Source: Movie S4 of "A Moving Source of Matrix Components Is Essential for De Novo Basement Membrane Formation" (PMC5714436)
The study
The authors film living Drosophila embryos carrying GFP-tagged basement membrane proteins and use mutants and altered hemocyte (macrophage) migration to study how basement membrane is first built.

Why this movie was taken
To compare matrix proteins with hemocyte dispersal, in five parts separated by title cards. Part 1: LanA-GFP (Laminin alpha) and Col IV-GFP (Collagen IV) embryos, GFP in grayscale and as a heatmap, alongside hemocyte dispersal and a graph of normalised fluorescence. Part 2: confocal, LanA-GFP green, hemocytes magenta, over the ventral nerve cord; control left, Pvf2-overexpressing right. Part 3: same layout with Col IV-GFP green, plus 3D reconstruction. Part 4: lattice light-sheet of a Pvf2-overexpressing embryo, Col IV-GFP green, hemocytes magenta, anterior up. Part 5: whole embryos, control left, +Pvf2 right; hemocytes magenta over transmitted light (top), Col IV-GFP green (bottom). Pvf2 is a hemocyte chemoattractant, misexpressed to disturb migration. Clocks are hours:minutes, except Part 4 (minutes:seconds). Exact genotypes and scale are not given here.

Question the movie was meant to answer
How do the level and distribution of Laminin and Col IV relate to hemocyte position over time, and does disturbing hemocyte migration change either protein?

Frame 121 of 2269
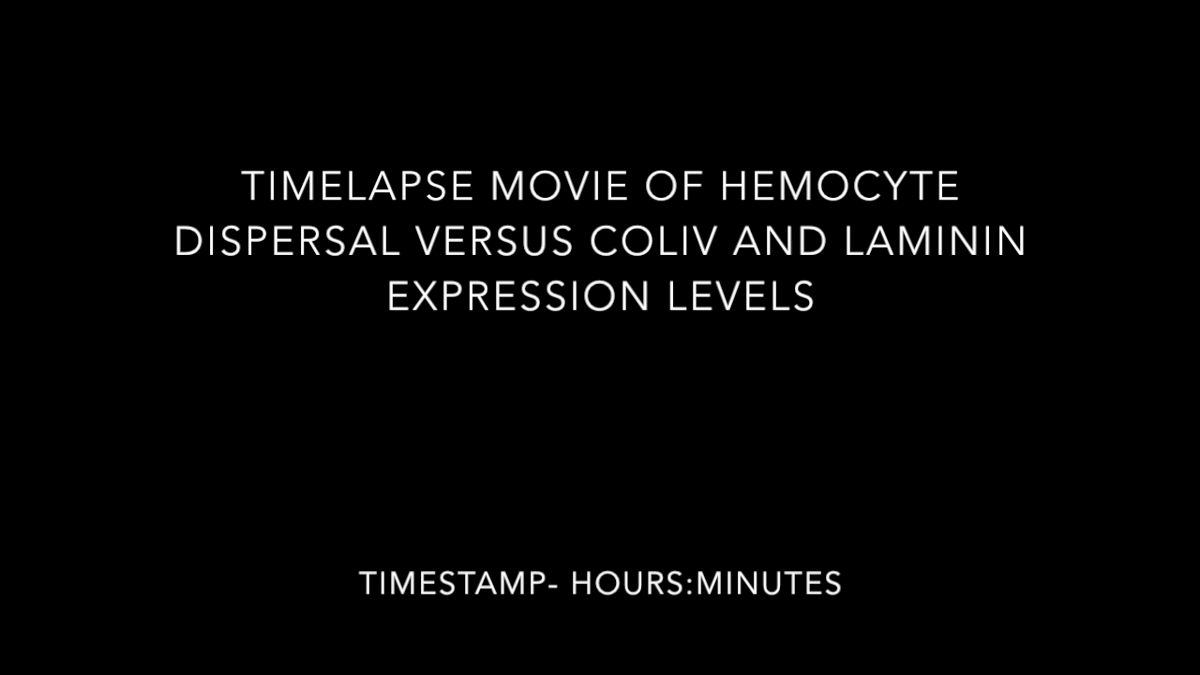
The system is the Drosophila embryo as it builds its first basement membrane, the thin extracellular sheet that lines epithelia, muscles and the ventral nerve cord. Laminin trimers, of which LanA is an alpha chain, bind cell-surface receptors and polymerise into an initial network. Collagen IV, also a secreted trimer, assembles into a covalently crosslinked network that gives the sheet mechanical strength. From other work, embryonic hemocytes are a major source of both proteins, though other tissues can also contribute. These macrophages arise in the head mesoderm and migrate along stereotyped routes, including the nerve cord, partly guided by PDGF/VEGF-related ligands such as Pvf2, until they are spread through the embryo.

A moving source raises the question of whether matrix is laid down where the cells go, or secreted into the body cavity and carried more widely before it binds. Laminin and Collagen IV need not behave alike. The first part compares the rise of each GFP-tagged protein with hemocyte dispersal; misexpressed Pvf2 later tests whether position matters.

This frame is only a title card announcing that comparison, so no embryo is visible and neither hemocyte position nor matrix level can yet be judged.

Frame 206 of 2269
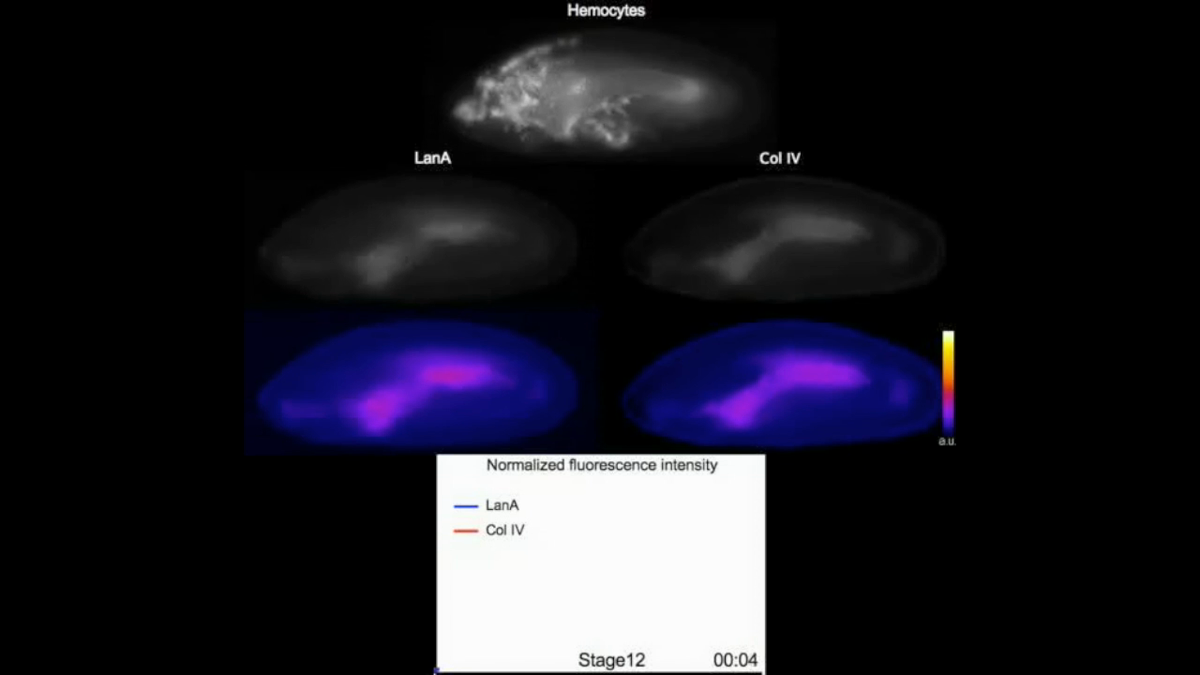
At stage 12 the hemocytes have left their head origin only in part, and neither matrix protein has built up much yet. Most of the labelled macrophages crowd the anterior, a file extends back along one edge, and a separate group sits mid-body on the opposite side. This fits known routes during germ-band retraction: one stream starts along the ventral side while another has crossed into the tail of the germ band, still folded over the dorsal side. The posterior body between these groups is almost free of them.

LanA and Col IV are both dim, and their graph traces have barely begun at 00:04. Their brightest signal is a bent central band, nearly identical in both embryos and unlike the hemocyte pattern. That band is probably yolk autofluorescence rather than matrix, so it should not be read as early deposition. This is the baseline: hemocytes are already moving before either protein rises appreciably, but one time point cannot show which rises first.

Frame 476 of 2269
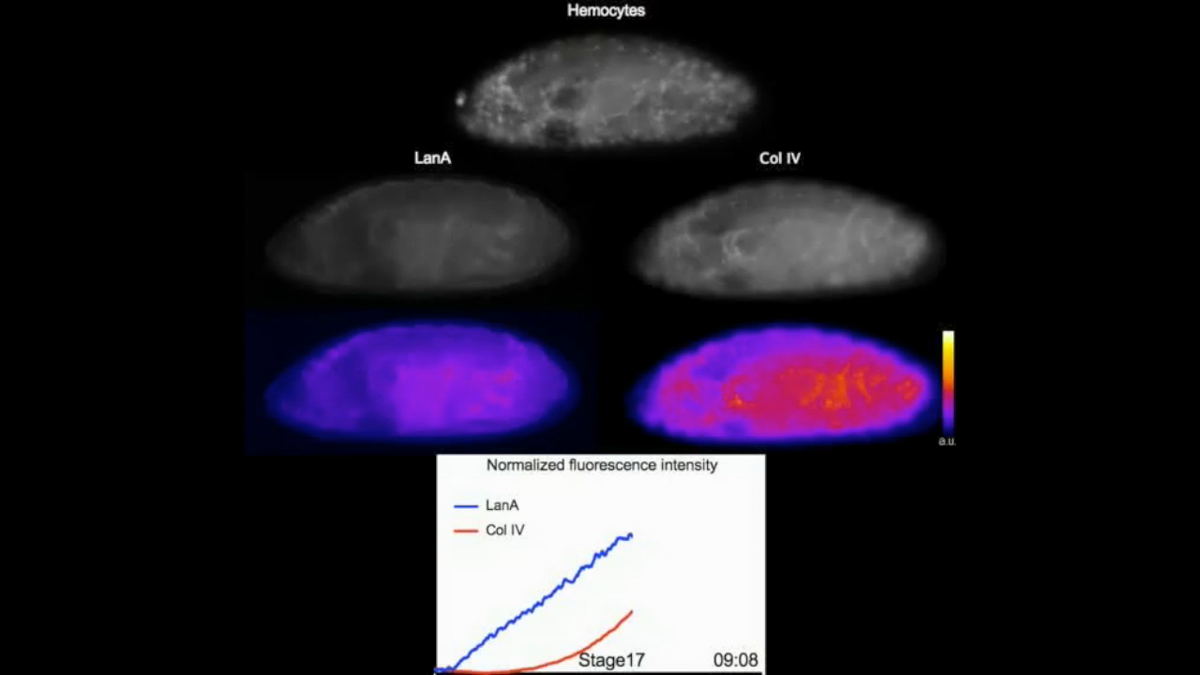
Laminin accumulates while hemocytes are still spreading, whereas Collagen IV builds up mainly after they are dispersed. As the germ band retracts, the posterior hemocyte group reaches the tail end. At 01:32 files from head and tail still leave a mid-body gap along the ventral edge, and they join into one line by about 02:04. By stage 15 the cells are scattered along the body. LanA leaves its baseline late in stage 12, near 01:10, and climbs almost steadily, but Col IV stays near baseline until around stage 15, then accelerates through stages 16 and 17. Col IV then brightens throughout the body and outlines internal organs, including a ring in the anterior, probably part of the gut.

This order fits Laminin forming a first scaffold that Collagen IV later joins, but timing alone cannot show dependence. Collagen IV's broad spread suggests secretion into the body cavity followed by binding to tissues, though widespread hemocytes could also deposit it locally. Because the traces are normalised, LanA's higher curve does not mean more protein. The central signal first follows the yolk into the forming midgut, supporting autofluorescence.

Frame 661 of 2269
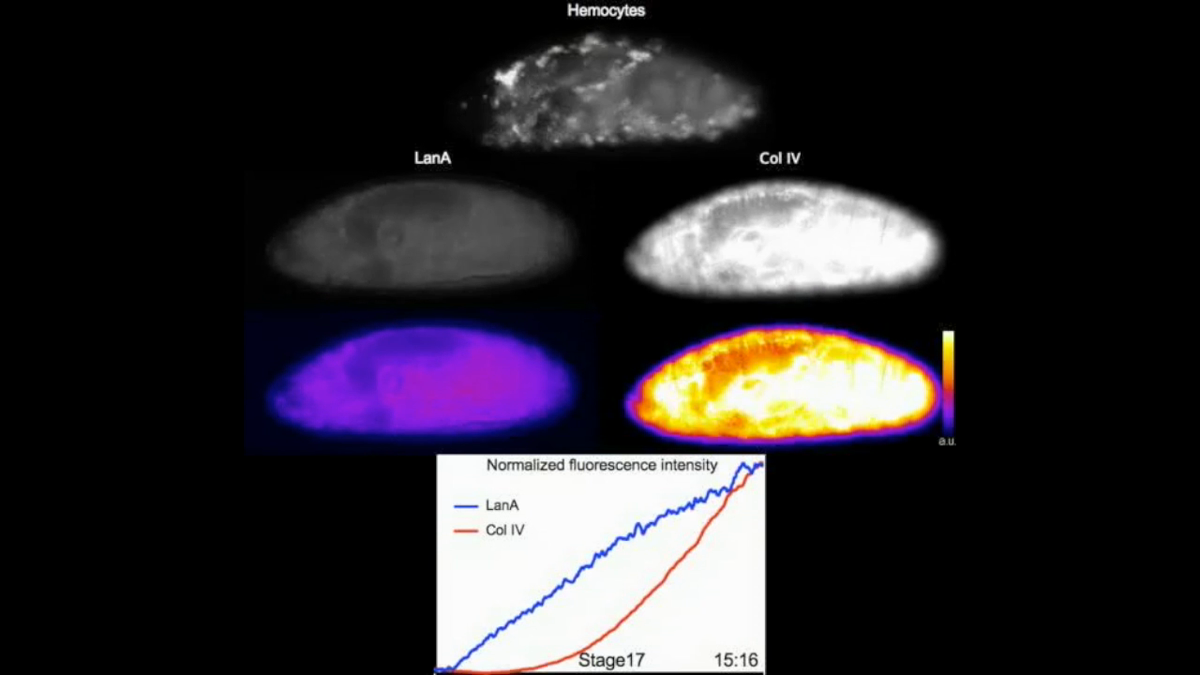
Collagen IV is now accumulating rapidly throughout the stage 17 embryo, while Laminin is still rising but more slowly than before. Col IV climbs almost linearly, brightening first in the posterior and around the gut until the display saturates there. The two traces meet near 15:16, which does not mean equal amounts, since each is normalised.

An elongated region from the anterior to mid-body stays relatively dim in Col IV, with a brighter, beaded margin. This is probably the condensing nerve cord, whose interior lacks the basement membrane that covers its surface.

Hemocytes change from evenly scattered spots to coarser bright patches, mostly anterior and along both edges, yet Col IV does not concentrate to match. That favours secreted protein spreading before it binds, although the hemocytes are in a separate embryo. Late fat body could also contribute, as it does in larvae.

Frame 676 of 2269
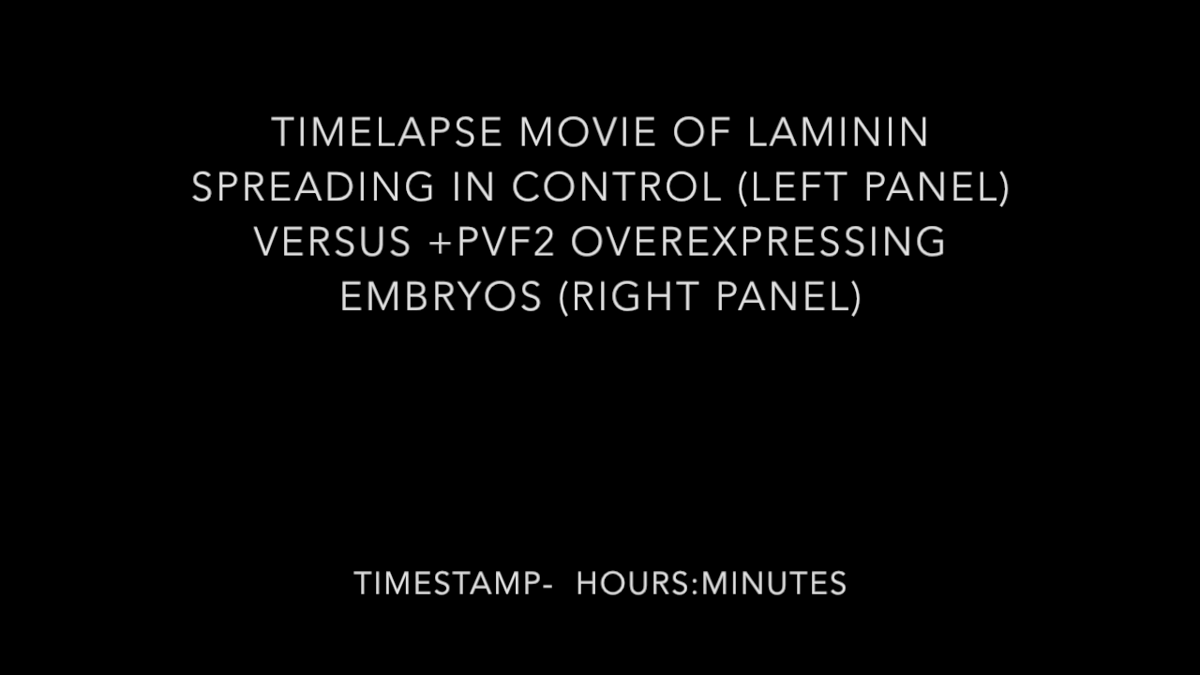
The movie now turns from timing to a test of cause: does Laminin need hemocytes nearby to accumulate on the nerve cord? Only the title card for control versus Pvf2-overexpressing embryos is shown, so there is no new evidence yet.

Pvf2 activates the receptor Pvr on hemocytes, and expressing it in the wrong place should draw these cells off their normal route. If hemocytes lay Laminin down where they crawl, the nerve cord surface they fail to reach should stay poor in LanA. If Laminin travels freely before binding, or other tissues make enough of it, LanA should appear evenly despite the missing cells.

The card's word "spreading" should not be taken as proof of diffusion. From other work, Pvr signalling also supports hemocyte survival, so a change in LanA could reflect altered cell number as well as position.

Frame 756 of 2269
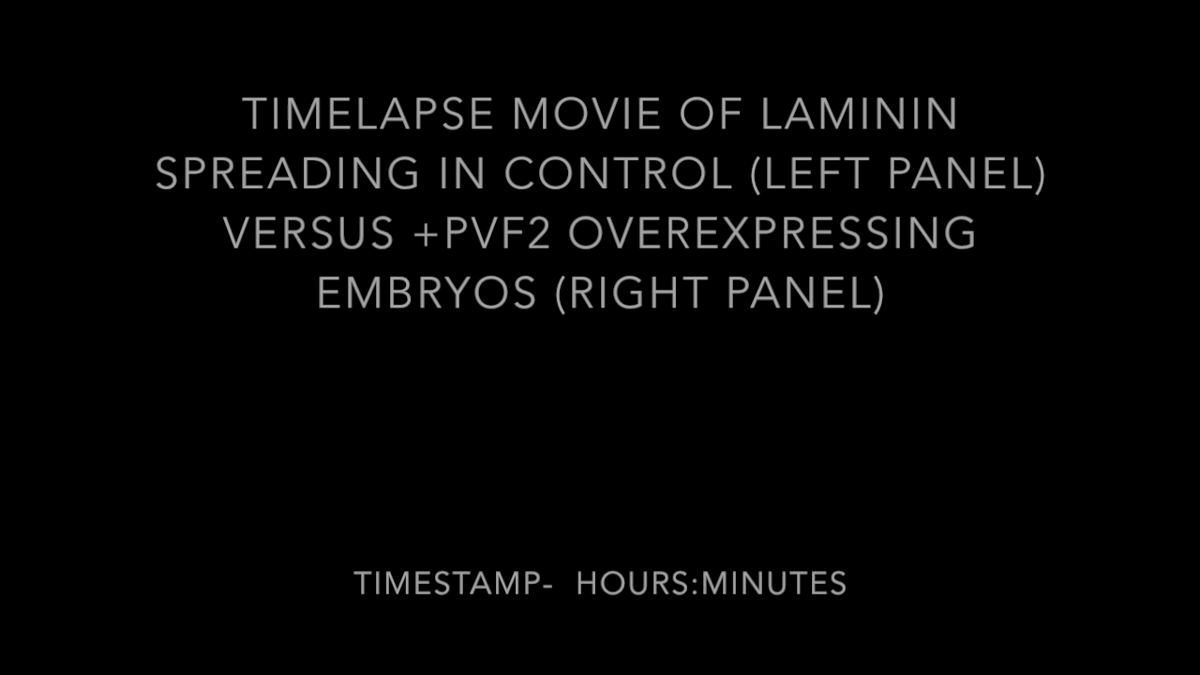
No embryo has appeared yet: the title card for the control and Pvf2-overexpressing comparison stays up throughout and is only now fading, so neither Laminin nor hemocyte behaviour can be judged and the question of whether Laminin needs nearby hemocytes remains open.

When the embryos appear, the most useful evidence will be LanA on stretches of nerve cord that hemocytes have not yet reached. In the control, Laminin rising ahead of the migrating cells would point to spread through the body cavity or to another source, whereas Laminin rising only behind them would favour local deposition. The Pvf2 embryo should then show whether that pattern holds when the cells are held elsewhere, provided that both embryos are compared at the same stage.

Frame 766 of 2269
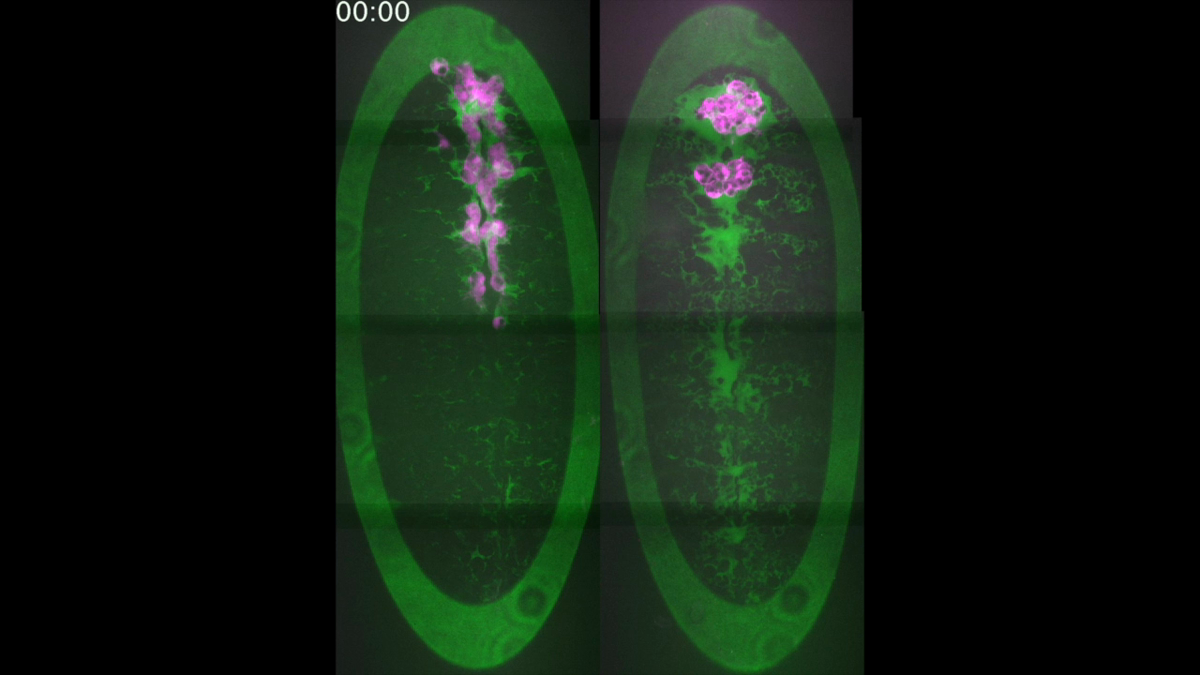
Laminin already lies on parts of the ventral surface that hemocytes have not reached, so its early appearance does not require a hemocyte nearby. In the control at 00:00, macrophages file along the midline from the head to about mid-body. LanA is strongest around them, but thin strands also lie to the sides and well behind the front, toward the tail.

In the Pvf2 embryo the hemocytes are rounded and held in two anterior clumps, yet LanA forms midline patches and a lateral meshwork along most of the nerve cord. The misplaced ligand has probably removed the cue drawing them backward. Laminin could reach these sites through the body cavity or come from other tissues, such as glia or muscle precursors.

LanA is also rich around the anterior clump, so hemocytes probably contribute locally. The stronger posterior LanA in the Pvf2 embryo could reflect a later stage, and one time point cannot show spreading.

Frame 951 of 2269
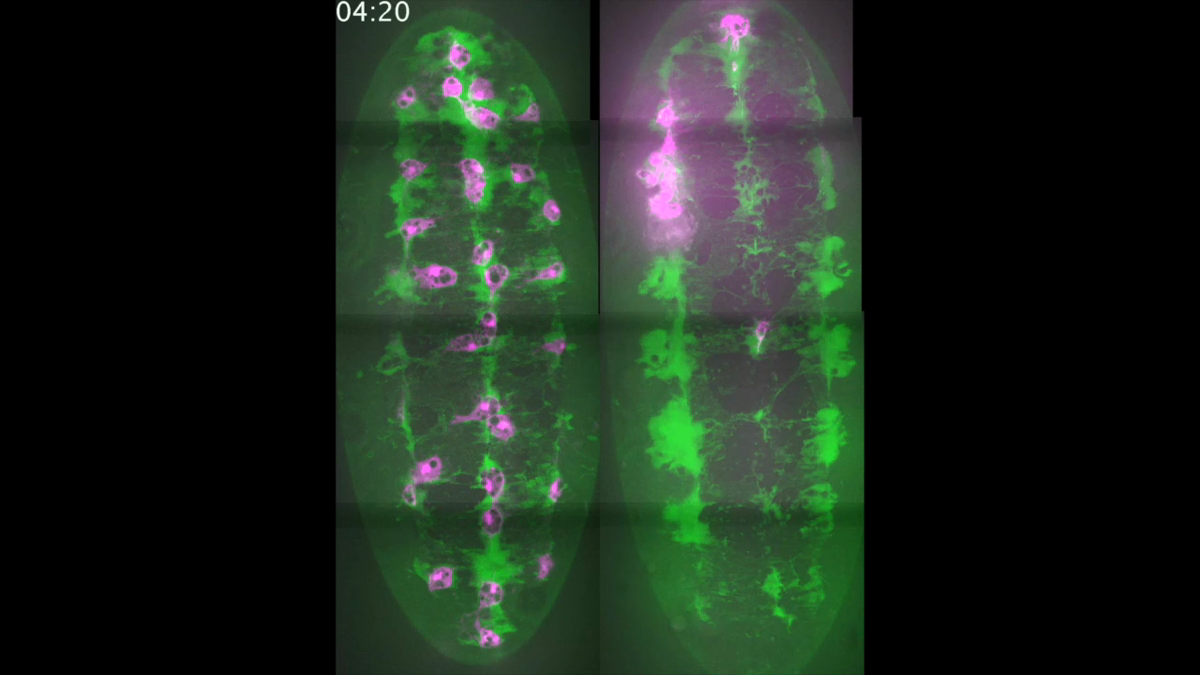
Laminin builds up along the edges of the Pvf2 nerve cord with few hemocytes nearby, while in the control it builds up along a midline that hemocytes occupy. In the control, hemocytes from head and tail join into a midline file by about 01:30, then move sideways from about 02:10 to form three spaced rows by 04:20, as LanA thickens along the midline and edges. This dispersal probably reflects contact repulsion between hemocytes and the opening of lateral spaces, both known from other work.

In the Pvf2 embryo the two clumps merge by 00:45 and stay anterior. From about 01:40 on one edge and 02:15 on the other, LanA forms repeated patches well behind them; only from about 03:20 do hemocytes collect along one side. One or two isolated cells also appear on the rear midline from about 02:45. Hemocytes therefore need not visit a site for Laminin to appear there, though they could still supply it from a distance.

Midline LanA meanwhile falls, in the rear by about 02:30 and farther forward by 04:15, unlike in the control. Tissue remodelling or a focus shift could explain this, but hemocytes may also help maintain it. The broad lateral patches may include unbound Laminin pooled in tissue spaces.

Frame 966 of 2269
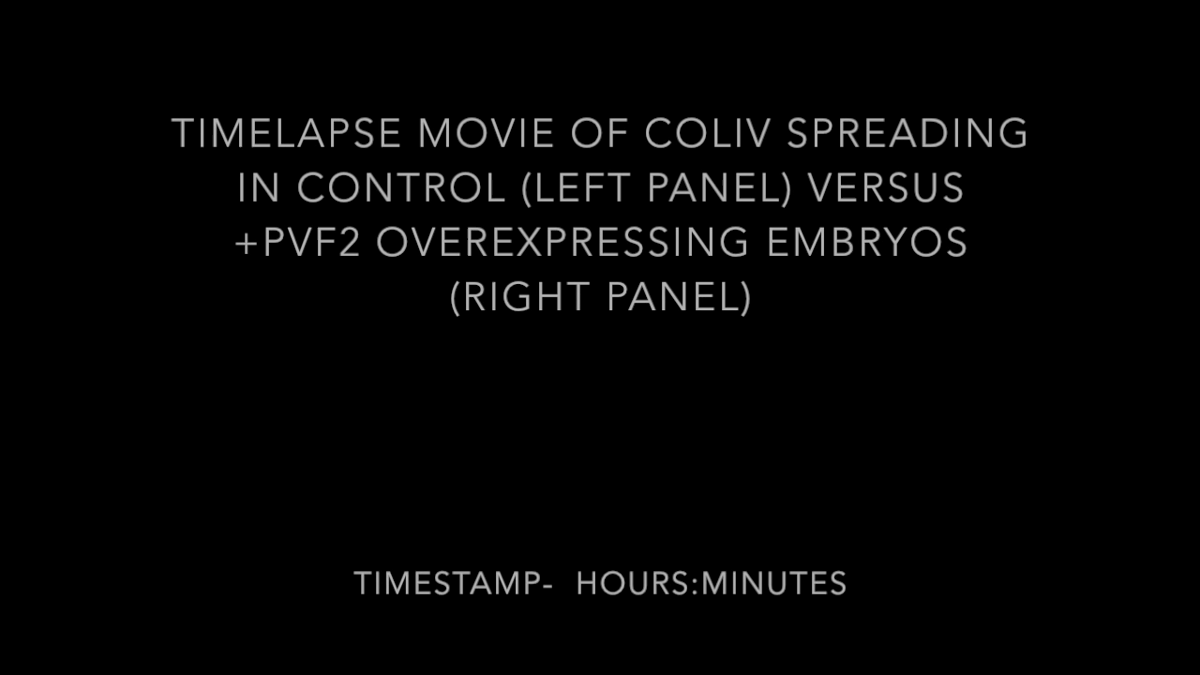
The same test now turns to Collagen IV: does it, like Laminin, reach nerve cord surfaces that hemocytes have not visited? Only the title card is shown, so there is no new evidence yet.

The answer could differ from Laminin's because, from other work, embryonic Collagen IV comes mainly from hemocytes, while Laminin has additional sources. Collagen IV trimers are also long, roughly 400 nm, and generally need a Laminin scaffold to be retained on a surface. If they stay close to the cells that secrete them, trapping hemocytes with Pvf2 should leave distant nerve cord poor in Collagen IV even though the previous part showed LanA there. If they travel freely in the body cavity, Collagen IV should appear far from the clump.

Because Collagen IV rose late in the first part, its absence early on would not by itself show failed spreading; stage-matched later frames matter most.

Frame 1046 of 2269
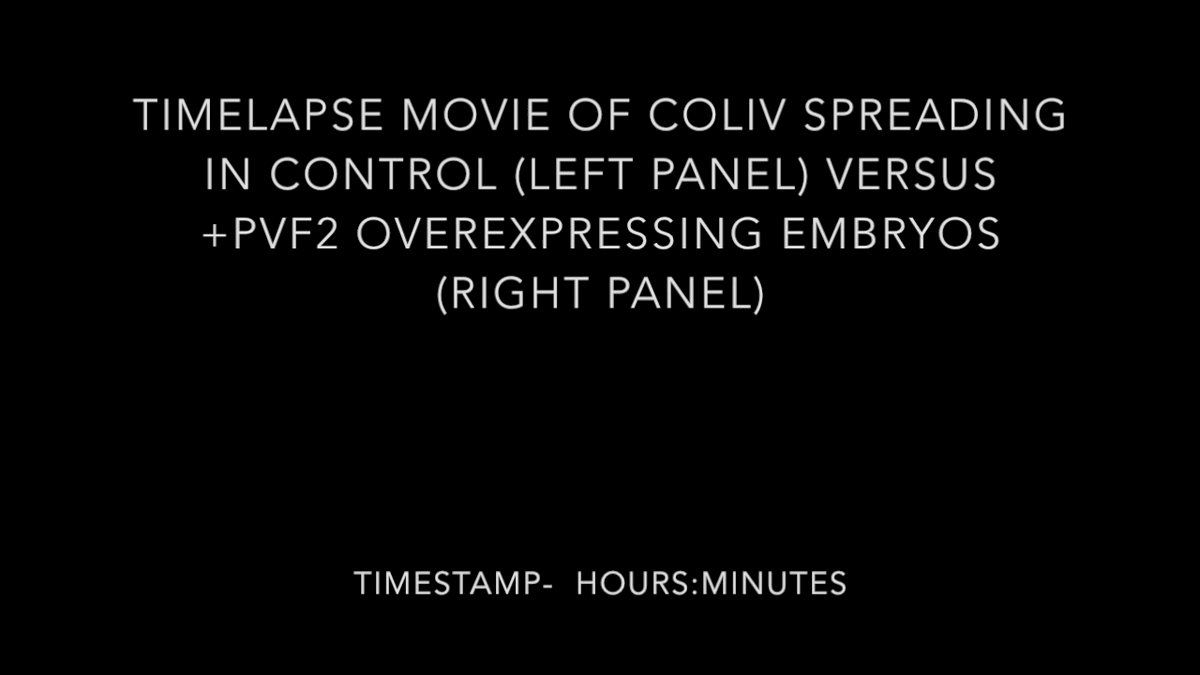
No embryo has appeared yet: the Collagen IV title card stays up throughout and is only starting to fade, so neither hemocyte position nor Collagen IV can be judged, and the question of whether this protein reaches sites far from its source is still open.

One distinction will matter when the embryos appear. Hemocytes make Collagen IV themselves, so Col IV-GFP inside a hemocyte probably reports protein still being folded and secreted, whereas signal in sheets or lines on the nerve cord where no hemocyte marker lies would report matrix already released and bound. In the Pvf2 embryo, a bright anterior clump alone would therefore not show local deposition. The telling comparison is the cell-free nerve cord behind it: a graded fall in Collagen IV with distance would suggest limited spread, while even labelling would suggest transport through the body cavity.

